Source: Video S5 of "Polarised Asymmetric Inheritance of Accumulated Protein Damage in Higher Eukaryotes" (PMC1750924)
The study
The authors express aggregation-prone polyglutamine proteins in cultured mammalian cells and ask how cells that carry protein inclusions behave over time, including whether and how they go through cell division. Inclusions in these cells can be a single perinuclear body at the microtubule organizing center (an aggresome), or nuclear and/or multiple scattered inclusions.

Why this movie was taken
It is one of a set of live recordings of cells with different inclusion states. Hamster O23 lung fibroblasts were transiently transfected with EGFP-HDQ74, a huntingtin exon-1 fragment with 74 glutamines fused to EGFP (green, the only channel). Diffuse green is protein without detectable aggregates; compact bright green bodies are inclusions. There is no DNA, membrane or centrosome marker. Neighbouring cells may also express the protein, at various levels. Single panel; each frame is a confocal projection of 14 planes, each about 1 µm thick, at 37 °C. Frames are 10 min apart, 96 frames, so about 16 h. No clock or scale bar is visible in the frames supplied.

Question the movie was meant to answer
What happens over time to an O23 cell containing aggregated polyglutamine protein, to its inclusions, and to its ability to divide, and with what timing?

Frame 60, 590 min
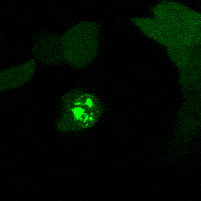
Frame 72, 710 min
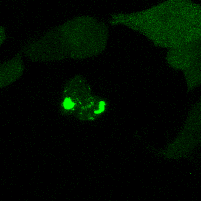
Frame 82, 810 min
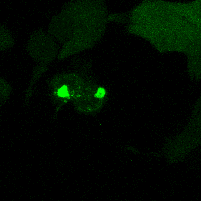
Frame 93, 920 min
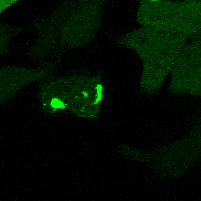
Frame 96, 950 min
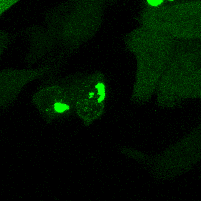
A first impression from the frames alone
The apparent daughter lobe may be a displaced, bulging nucleus rather than half of a cleaving cell. Seen: from 620-650 min the two aggregate clumps line the edge of a round region filled with fine puncta, while the other lobe is smoother at 700 min. A rimmed, speckled, round region beside the rod is clear again at 950 min. Inference: the region is of the same order of size as the area that held the ring of foci at 430-540 min, so the two-lobed shape could be a nucleus pushed to one side of a contracted cell, with intranuclear aggregate moved to its periphery. This would explain why a supposed furrow persists for over five hours without separation. It competes directly with the stalled-cytokinesis reading. At 950 min the rod appears to lie at or beyond the rim, which counts against it being intranuclear.

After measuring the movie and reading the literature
Speckled lobe is probably a stalled daughter cell
In the one cell filmed, huntingtin clumps move outward as the cell rounds, and the cell then pinches into two similar lobes at the pace of dividing neighbours but is not seen to separate for over five hours, so the speckled lobe is more likely a stalled daughter than a nucleus pushed aside, although no DNA marker proves it.

The question is whether the speckled lobe carrying the curved aggregate is half of a dividing cell or a nucleus pushed aside. The deciding test, a DNA, lamina or membrane marker, does not exist for this movie, and only one such cell was filmed. What follows rests on shape and timing.

The description is largely right. At 620-650 min two clumps line a round, punctate right lobe, and a round speckled area sits under the rod at the end. The contrast with a smooth sister lobe is not constant: texture is 0.32 against 0.19 at 700 min, but equal at 650.

The events just before the cleft favour division. At 600-610 min the tail retracts and the cell becomes a disc. The outermost bright material moves from 7-10 px from the cell edge to 5.4-6.3 px at 610, before the cleft, at every threshold tried. The disc elongates at 620 and has two lobes at 630. Two of two measured neighbours split in the same way; their daughters have 0.64-0.80 of the round cell's radius, and the test lobes 0.70 and 0.80. S2 and S6 show comparable divisions.

Some measurements went against this reading. The median depth of bright pixels falls only with the cleft, and an earlier value of mine that suggested otherwise came from merged clumps. Diffuse unevenness dips at 610 min but later returns to its earlier range. The right lobe is 1.6-1.9 times brighter at 650-700 min. Lobe and foci-zone sizes are too close to choose between the readings. Nuclear breakdown is therefore inferred.

At 940-950 min the rod lies outside the speckled circle, at the cell edge. That circle may be a re-formed nucleus in a daughter, the part of the reader's idea that survives. A lasting cleft needs no displaced nucleus; stalled or regressing cytokinesis would also give it.

The paper already reads this as division with severely delayed cytokinesis, and shows one fixed multiple-inclusion cell with a disorganised midbody. Its dating deserves caution. Fig 3D puts entry at 350' and completion at 900', on a clock about 50 min behind the file, judged by eye; its last panel is at or near the final frame. The mitosis-like rounding comes about 200 min after the stated entry, and the lobes still adjoin at the end, so completion is not demonstrated.

Verdict: real lobe; displaced nucleus not supported (about 12%) but not excluded; stalled daughter about 75%; division already in the source.

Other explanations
1. Displaced, bulging interphase nucleus (reader's reading), about 12%. For: size compatible; right lobe brighter and more speckled at 650-700 min; median clump depth changes only with the cleft; rimmed circle at 950 min. Against: outermost clumps approach the cell edge before the cleft (a nucleus touching the edge could also give this); the cell rounds and splits as dividing neighbours do; puncta occur in both lobes at 650; both lobe sizes fit daughters; the rod lies outside the speckled circle at 940-950 min.
2. Furrow regression to one binucleate cell: a variant of the best explanation, about half of its weight. Area rises from about 1,400 to 2,600 px, lobes merge at the upper edge at 820-920 min, two territories reappear at 930-950. Unresolved.
3. The late speckled circle (radius 11-14 px) is a re-formed nucleus inside a daughter: about 50%, compatible with division, untested.
4. Blebbing or dying contracted cell, about 10%. For: poor morphology, shrinkage. Against: it re-spreads at 870-950 min and the lobes last hours.
5. Projection overlap or display artefact, about 3%: the sequence is continuous over more than 30 frames.

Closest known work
Nearest, opened: PMC1750924 (the source): same cell, read as division with severely delayed cytokinesis; same conclusion as mine for the lobe. Left as new: only the later date of the rounding and the doubt about completion. PMC2593798 (opened, passages): huntingtin-exon1-103Q-EGFP aggregates beside the nucleus dent the lamina, intranuclear ones leave lamin B1 normal in CHO cells; fixed, no mitosis, no nucleus displaced into a lobe. PMC4891019 (search opening only): cytokinesis regression and multinucleation after chrysotile; same outcome class, different agent. No paper found in 8 title/abstract searches follows nuclear polyglutamine foci live through mitosis.

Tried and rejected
Foci depth excluding the aggresome: rejected at 610 min because of merging; replaced by all bright pixels, where the outer fifth moves outward but the median does not. Diffuse unevenness as a breakdown marker: dips for a few frames, then overlaps the earlier range; weak. One threshold setting left no bright pixels and crashed the script, so two of four planned settings were not run. Lobe versus foci-zone size: not decisive. Watershed often returned one object, so neck width is not used. Lobe texture as nuclear signature: inconsistent. Interphase nuclear outline: not resolvable. H2B movies S3/S4: HEK293 mitosis with a single aggresome, do not test nuclear foci.

